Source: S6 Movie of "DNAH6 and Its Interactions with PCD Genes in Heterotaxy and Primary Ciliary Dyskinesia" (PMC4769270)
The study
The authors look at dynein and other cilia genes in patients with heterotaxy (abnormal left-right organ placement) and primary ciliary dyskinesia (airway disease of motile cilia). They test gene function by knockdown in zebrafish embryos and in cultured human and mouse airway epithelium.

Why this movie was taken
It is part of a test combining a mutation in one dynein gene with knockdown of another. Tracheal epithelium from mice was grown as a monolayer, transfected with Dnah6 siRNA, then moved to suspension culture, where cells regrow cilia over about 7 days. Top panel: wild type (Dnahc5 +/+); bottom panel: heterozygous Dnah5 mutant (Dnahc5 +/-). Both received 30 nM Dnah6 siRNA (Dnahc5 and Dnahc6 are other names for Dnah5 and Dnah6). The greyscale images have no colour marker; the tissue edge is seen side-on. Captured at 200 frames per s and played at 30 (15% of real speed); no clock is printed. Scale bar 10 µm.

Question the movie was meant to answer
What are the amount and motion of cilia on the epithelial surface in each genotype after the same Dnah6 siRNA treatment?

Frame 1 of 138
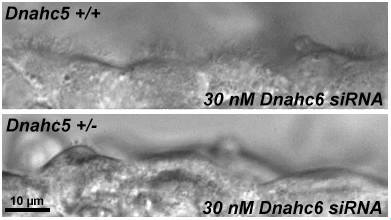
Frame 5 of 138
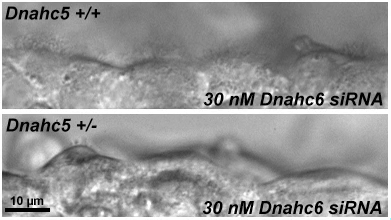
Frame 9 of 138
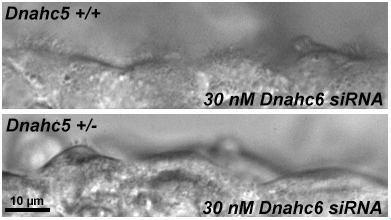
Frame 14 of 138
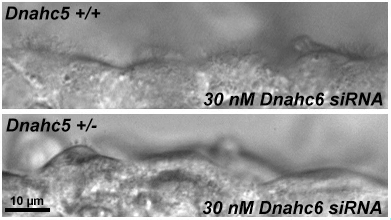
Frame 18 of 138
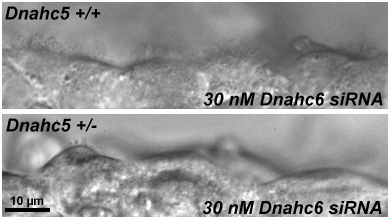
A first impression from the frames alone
Same siRNA dose: heterozygous cells lack a ciliary fringe, rather than carrying a still one. Seen: the wild-type cells carry patchy beating fringes, while the heterozygous border has only a few short projections from first to last frame. Established: outer-arm motor defects usually leave cilia of near-normal length that beat weakly or not at all, and one good Dnah5 copy is normally enough. Inference: the shared dynein shortage may limit cilium growth or stability, which a purely motor role for these genes does not predict. A stronger knockdown, a mutation-only effect or poor multiciliated-cell differentiation could give the same picture.

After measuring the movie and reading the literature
Bare airway edge, but its label is contradicted
In this one field the lower airway tissue shows no beating fringe of cilia, as the authors report, but the same field appears in the paper's own Figure 4D labelled as wild type at a higher siRNA dose, so this panel cannot show that the mutation made the difference.

Two tests this claim needs cannot be run: an untreated Dnah5 heterozygote is not shown in S6 or Fig 4D, and there is only one field per genotype. A third came out against it: the panel's label is contradicted inside the paper.

What is seen. In the upper field, cilia beat at about 9-12 Hz, and 61% of 376 border columns carry a moving band at least a micrometre tall. In the lower field 0 of 376 do. The test would have caught wild-type motion at half strength, though not at a third, so feeble twitching is not excluded. A few still stubs, about 1-2 um, stand on one dome. Part of the border is blurred, but the in-focus dome has no long still fringe, of the kind easily seen in both Dnai1 -/- panels of S5. The first reader described this one field fairly.

What it means is not settled. The lower panel is labelled Dnahc5 +/-, 30 nM. The same dome, bump, dark arc and granules appear in Fig 4D labelled Dnah5 +/+, 50 nM. Eight of eight landmarks map across, with R2 above 0.999, and 0 of 5,000 shuffles do as well; the match survives leaving each landmark out. Against a plain copy, the figure version must be stretched about 16% sideways, and landmarks were placed by eye. Both labels cannot be true. Which is wrong, and why, is unknown. By eye 5 of 6 Fig 4C panels keep their S5 labels, so this is an exception. The field Fig 4D shows as heterozygous at 30 nM carries a tuft of cilia, close to the first reader's own refuting condition. In S5, 1 of 2 Dnai1 heterozygous panels also keeps cilia.

The idea is already the authors'. They report sparse ciliation in heterozygous cells, short cilia after Dnah6 knockdown, unchanged FOXJ1, CCNO and MCIDAS, and a possible DNAH6 role in doublet stability. The nearest other paper, PMC7464104, finds that Dnah5 or Dnai1 siRNA leaves ciliation and length not significantly changed, and that controls are only about 16% ciliated. The first fact supports the premise; the second warns that a bare field is easy to find. Knockdown at 30 and 50 nM also overlaps within error.

Cause is untested here: siRNA strength, genotype and patchy regrowth all fit. The decisive step is the genotype and dose record of the original recording, then blinded counts in both genotypes at 0, 30 and 50 nM. The finding is in the source paper, and this panel is weak evidence for it.

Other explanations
1. True combined effect of one lost Dnah5 copy and 30 nM Dnah6 siRNA (about 0.3, needs the movie label to be right). For: authors' text and S6 legend; two experiments with two replicate cultures each. Against: label conflict; no ciliation counts in the passages, figures or supplements I read; no untreated Dnah5 +/- panel in S6 or Fig 4D although the text cites S6 for it; Fig 4D heterozygous 30 nM field has a tuft.
2. Stronger knockdown in wild type at 50 nM (about 0.3, needs the figure label to be right). For: Fig 4D label and mostly bare 50 nM wild-type S5 panel. Against: S6 title and legend; 30 and 50 nM transcript levels overlap within error bars.
3. Patchy reciliation or chosen field (about 0.3, may overlap with 1 and 2). For: a later paper from the same laboratory gives only 16.3 +/- 8.7% ciliation in controls. Against: the authors describe controls as densely ciliated, and both no-siRNA S5 panels are.
4. Full-length still cilia missed through defocus (about 0.1). For: shelf and bump blurred. Against: the in-focus dome has only short stubs, and still fringes are plain in both Dnai1 -/- panels of S5.
5. Failed multiciliated-cell programme (low, not tested here). Against: CCNO, FOXJ1 and MCIDAS transcripts unchanged by Dnah6 knockdown, though not tested in Dnah5 heterozygotes.

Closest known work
PMC4769270 (source; opened): same result and same interpretation; differs only in not noting the label conflict.
PMC7464104 (opened; same laboratory and suspension assay): Dnah5 or Dnai1 siRNA leaves ciliation and length not significantly changed (Dnah5 15.0 vs control 16.3%; 3.2 vs 2.6 um) with about half immotile, while Ccdc39 siRNA cuts ciliation to 3.8%. Supports the premise that outer-arm loss leaves cilia standing; does not test Dnah6 or double dosage.
PMC10393236 (partly opened): Dnaaf5 gene dosage changes PCD phenotypes; one assembly factor, not two dyneins.
PMC6825154 (abstract only): DNAH6 mutations with malformed sperm flagella.
Left as new: no biology; only the label conflict. One search found no correction, but this index may not hold one.

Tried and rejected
Power-ratio map: dominated by compression blocks. First S5 band-power test: NaN in two panels, rerun. S5 bare Dnai1 +/- panel still scored 48% of columns after drift correction; its power is mostly slow (low/high 7.8, against 1.1 in the untreated heterozygote), which suggests leftover whole-tissue movement, but this test does not confirm it as motionless, so it is called bare by eye only. The 4.3 Hz peak on the lower border comes with equal or larger slower power and is not read as beating. Pixel registration of Fig 4D was impossible because figure files are not in the sandbox, so landmarks were used.

